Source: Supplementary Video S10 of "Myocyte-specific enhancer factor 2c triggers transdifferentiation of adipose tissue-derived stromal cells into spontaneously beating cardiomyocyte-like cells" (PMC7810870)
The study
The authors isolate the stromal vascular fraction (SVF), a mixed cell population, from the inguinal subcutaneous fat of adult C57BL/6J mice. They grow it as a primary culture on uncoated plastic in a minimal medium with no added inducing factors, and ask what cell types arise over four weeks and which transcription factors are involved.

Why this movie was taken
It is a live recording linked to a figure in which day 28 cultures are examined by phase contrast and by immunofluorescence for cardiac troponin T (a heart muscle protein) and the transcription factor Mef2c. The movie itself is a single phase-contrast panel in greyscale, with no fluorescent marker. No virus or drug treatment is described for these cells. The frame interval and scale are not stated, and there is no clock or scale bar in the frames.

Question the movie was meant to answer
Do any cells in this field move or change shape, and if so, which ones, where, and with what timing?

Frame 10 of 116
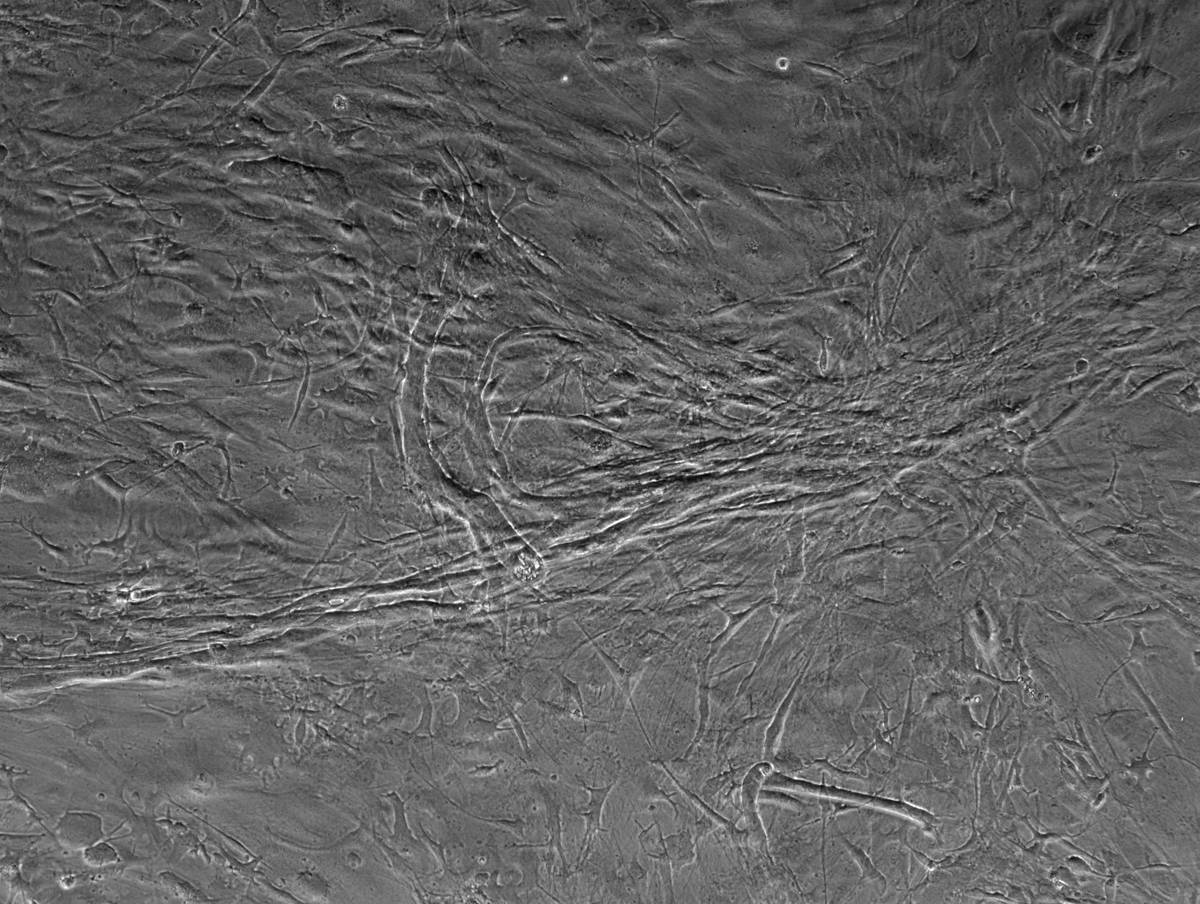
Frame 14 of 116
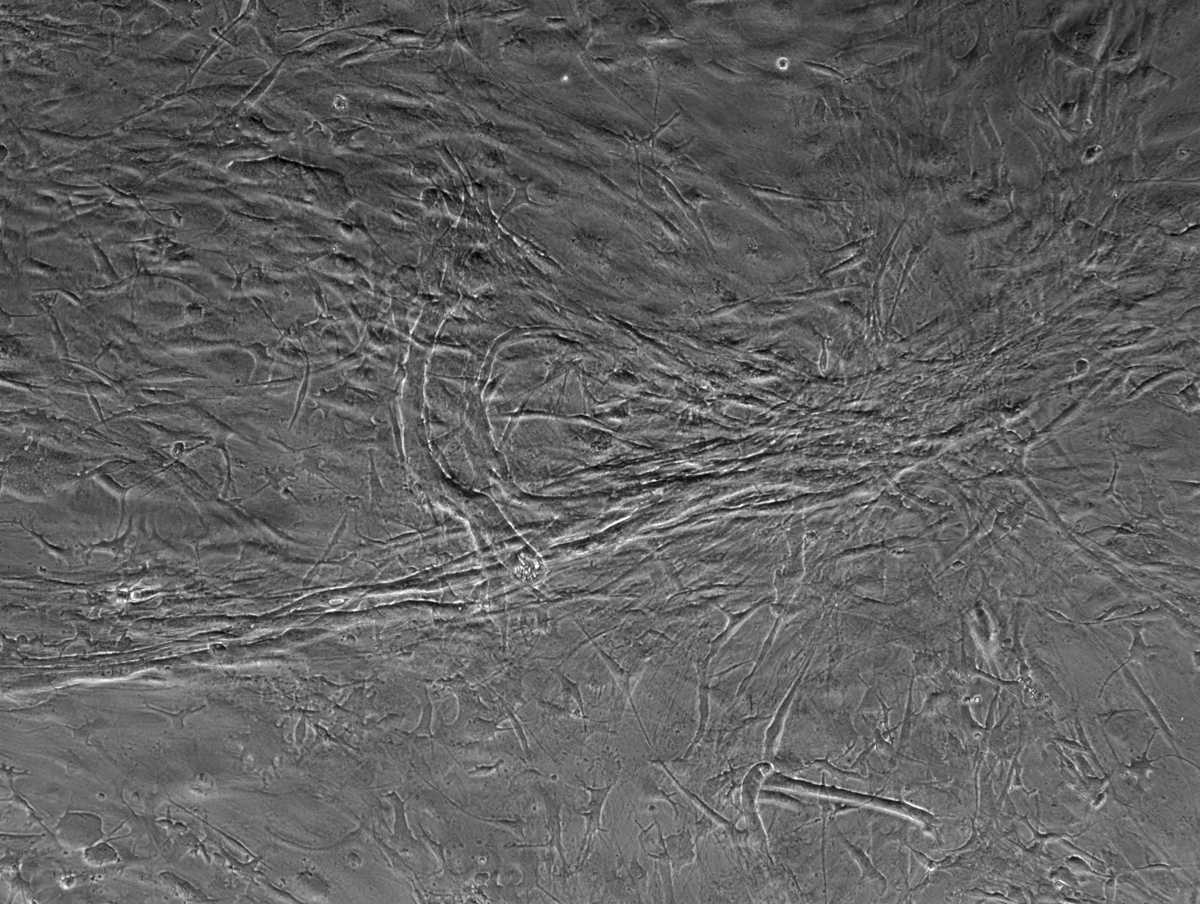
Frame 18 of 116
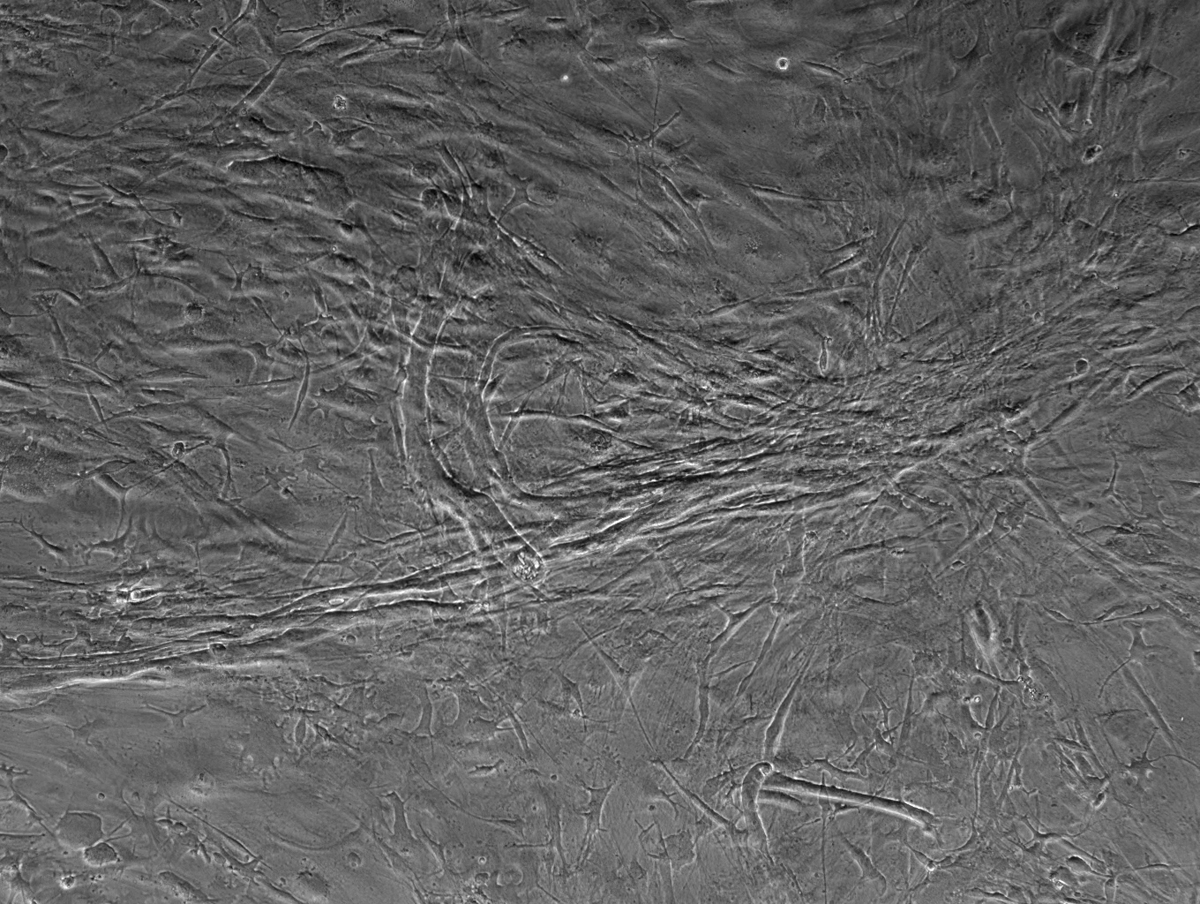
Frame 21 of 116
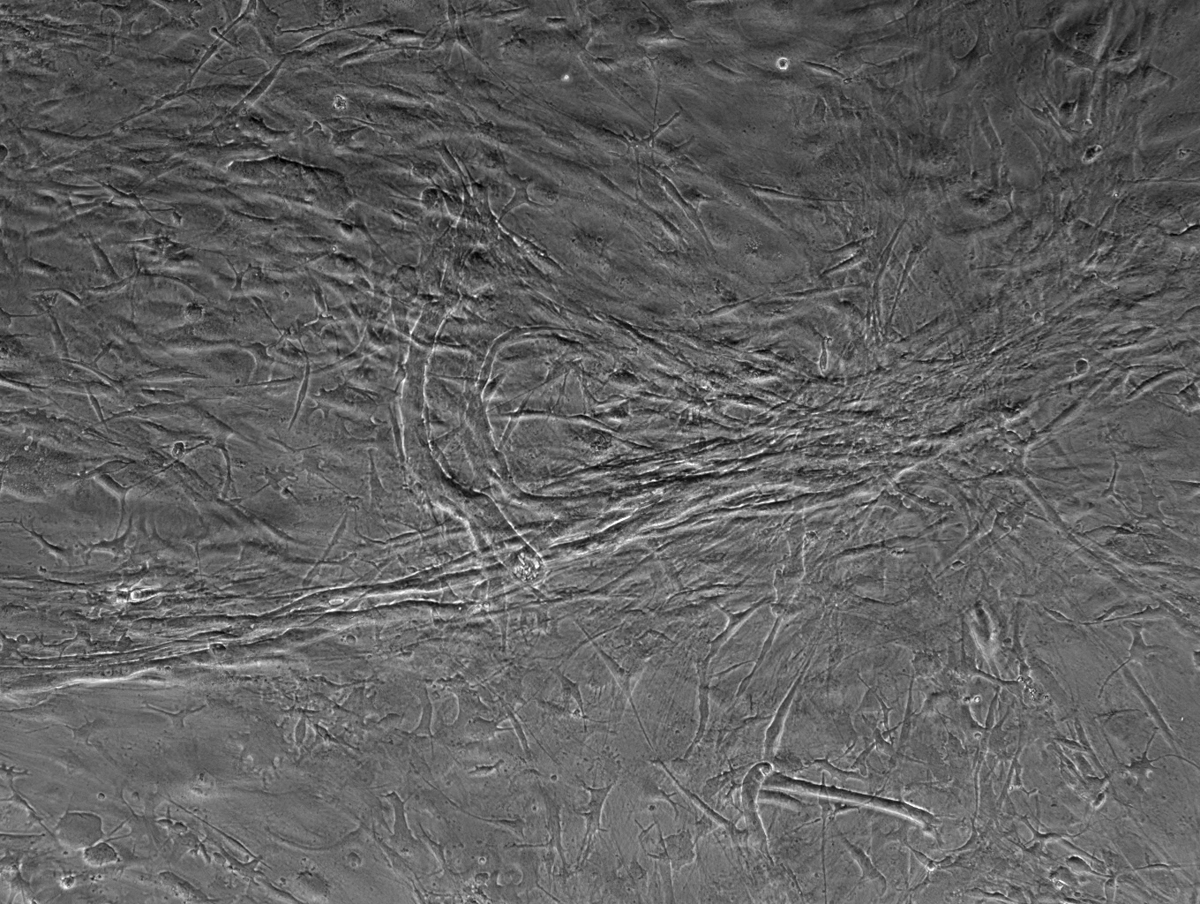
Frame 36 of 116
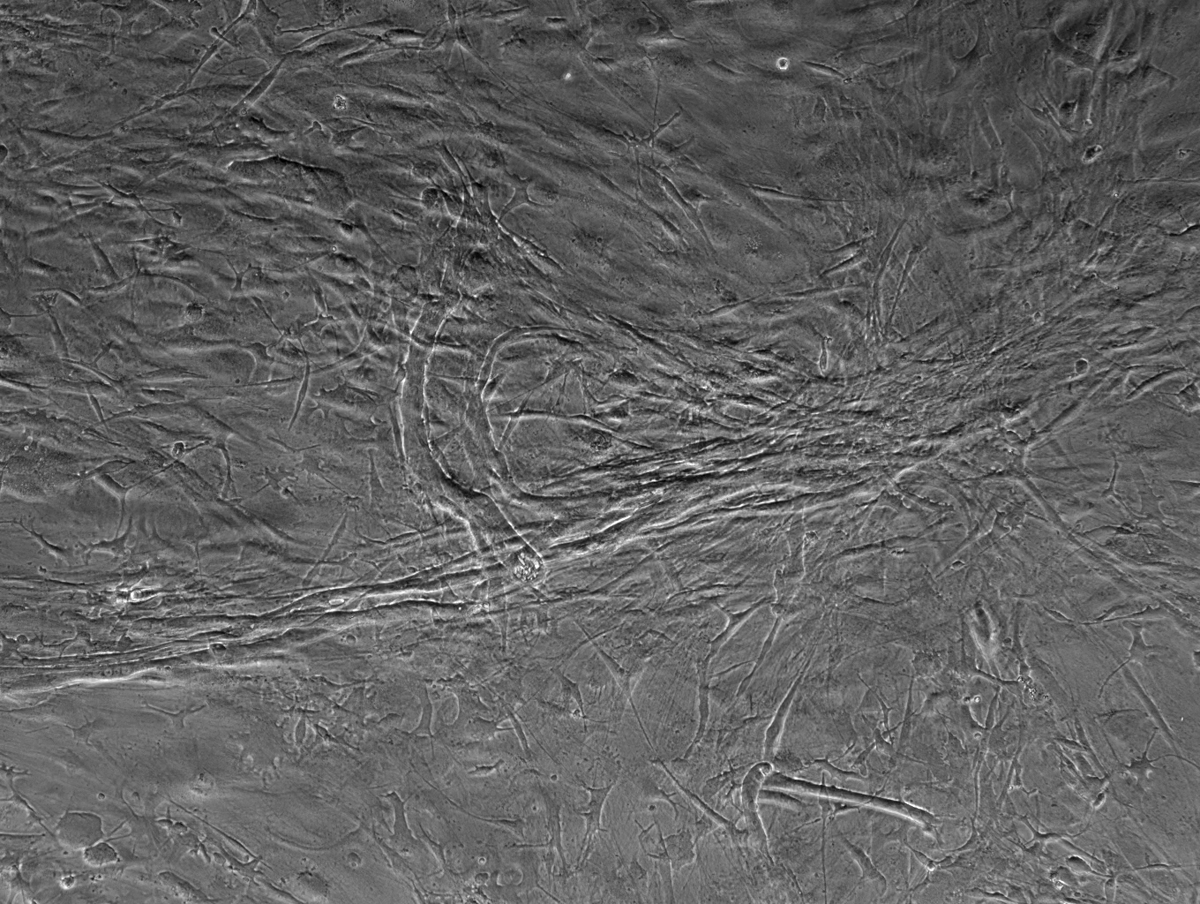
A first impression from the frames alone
Two nearby sites in one uninduced day 28 culture contract repeatedly at very different paces. Seen, as logged in the notes: the tube shortens at frames 18, 43, 66, 86 and 108, and the slender element makes about 23 smaller pulls. Most pulls fall while the tube is at rest. Known: coupled heart muscle cells usually beat together, whereas unlinked myotubes or muscle-like cells keep their own pace. Inference: the culture holds at least two separately excitable units rather than one beating sheet, which matters for calling the cells cardiac-like. The contact sheets alone are too coarse to re-measure these movements.

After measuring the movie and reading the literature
Two neighbouring muscle-like cells beat to different clocks
In one dish of mouse fat-derived cells, a thick tube-shaped cell contracted 5 times while a thin element roughly a quarter of a millimetre away pulled 23 times, with no fixed delay between them, which suggests two separate beaters although no electrical or calcium recording of this field exists to prove it.

First, what is missing: no calcium, voltage, dye or staining data exist for the slender element, so electrical separation is inferred from movement alone, in one field.

In that field of uninduced mouse fat cells, two things beat. A thick curved tube shortens five times, starting at frames 18, 43, 66, 86 and 108; a thin element just below the cord pulls 23 times, about every five frames. The tube chord shortens 2-3 px and the slender body moves 0.86 px, against resting scatter of 0.03-0.05 px; the detector finds 0 events in 198 background patches. The first reader's frames and count hold. The slender pace is irregular (CV 0.37 against 0.09), with paired pulls and one held shortening.

The slender element works without the tube: 17 of 23 pulls start away from tube onsets, and in 14 of 14 tube-free pulls the tube stays still within 0.08 px. It shortens toward its own nearly fixed tip, so drag does not explain it. The reverse is less certain. Only 1 of 5 tube beats (frame 43) finds the slender element clearly at rest. Onsets coincide within one frame in 3 of 5 beats, as chance predicts (2.8), and no delay from 0 to 6 frames fits. A positive control on the tube gives 5 of 5, but power against a tight drive is only 21%. Two pacemakers is the best reading, about 87%; one pacemaker with irregular block remains possible.

This says nothing about cardiac or skeletal identity: unconnected heart cells also keep their own time.

The source paper stresses synchrony within clusters and says rate varies with cluster size; no passage I saw mentions two rhythms in one field. Fig. 6c shows this field and arrows the tube, but its crop ends before the slender element. In its day 14 movie S8, six cells fire 12, 7, 5, 3, 1 and 1 times in 40 frames and 0 of 15 pairs correlate above 0.5. In day 28 S9 the main bright cells fire together, which speaks against generalising.

The nearest paper opened reports rat fat cells beating independently before fusing and beating together; mouse clusters beat 'in part' synchronously. What is left is one measured pair at a later stage: a new case of a known kind. A side lead is that 1 of 3 cTnT-positive structures in Fig. 6c clearly contracts; the upper inner arc moves with every tube beat, so active shortening there is not excluded.

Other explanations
(1) Noise or codec artefact: <1%. Against: 0 events in 198 control patches, rest SD 0.05 px against 0.86 px, no 12-frame lock. For: near-frozen frames blur timing by 1-2 frames.
(2) Passive drag of the slender element by the tube: <2%. Against: 17 of 23 pulls start away from tube onsets; shortening converges on a fixed tip; at frame 43 the tube beats and the slender length changes <0.1 px. For: weak motion reaches (700,700) at tube beats.
(3) One fast pacemaker with irregular block to the tube, or weak coupling: about 10%. For: the mean ratio is 4.5, 4 of 5 tube onsets have a pull in the same or next frame, and test power is only 21%. Against: lags of -1, +/-2, +1, -3 and 0 frames; 3 of 5 within 1 frame when 2.8 are expected.
(4) The slender element is pulled by an unseen contractile cell beside or beneath it: about 15%. This changes which cell beats, not that there are two rhythms.

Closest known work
Nearest: PMC5290532 (opened at passages). Rat SVF on gelatin hydrogel with induction: 'spontaneous and independent' beating of individual cells first, concurrent beating after fusion into multinucleated myotubes, and calcium waves independent of each other. Same phenomenon. Differs: rat, hydrogel, induced medium, about 2 weeks, early single cells.
PMC4206990 (opened at passages): mouse fat SVF in semi-solid medium; thick multinucleated tubes beat 'in part in a synchronous way'; skeletal and cardiac subpopulations. Same cell source and partial synchrony; no paired intervals in the passages read.
PMC8178324 (opening of abstract in search results only, not opened): isolated cardiomyocytes have their own intervals and synchronise on clustering.
PMC7810870 (source, opened): synchrony within clusters.
Left as new: one measured pair of rhythms at day 28, uninduced on plastic, in a field published as an example of beating cells.

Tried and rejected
Went against or weakened the reading: 4 of 5 tube onsets have a pull in the same or next frame (p=0.26); the slender element is clearly at rest in only 1 of 5 tube beats; coincidence-test power is 21%; S9 cells at day 28 are synchronous, main bright pairs r 0.91-0.99, though some dim regions there correlate poorly or negatively and may be background or movement.
Residual motion outside tube events reached 0.23 px at the debris by the tube's lower end and 0.14 px at cord (628,565); neither follows the slender trace.
Rejected: floating debris streaks; a third rhythm, since clustering gives only two; synchrony scoring of S3 and S5, because of whole-sheet drag. Real rates not given: at 15 frames/s (stated for calcium imaging only) about 180 and 40 per minute, inference.

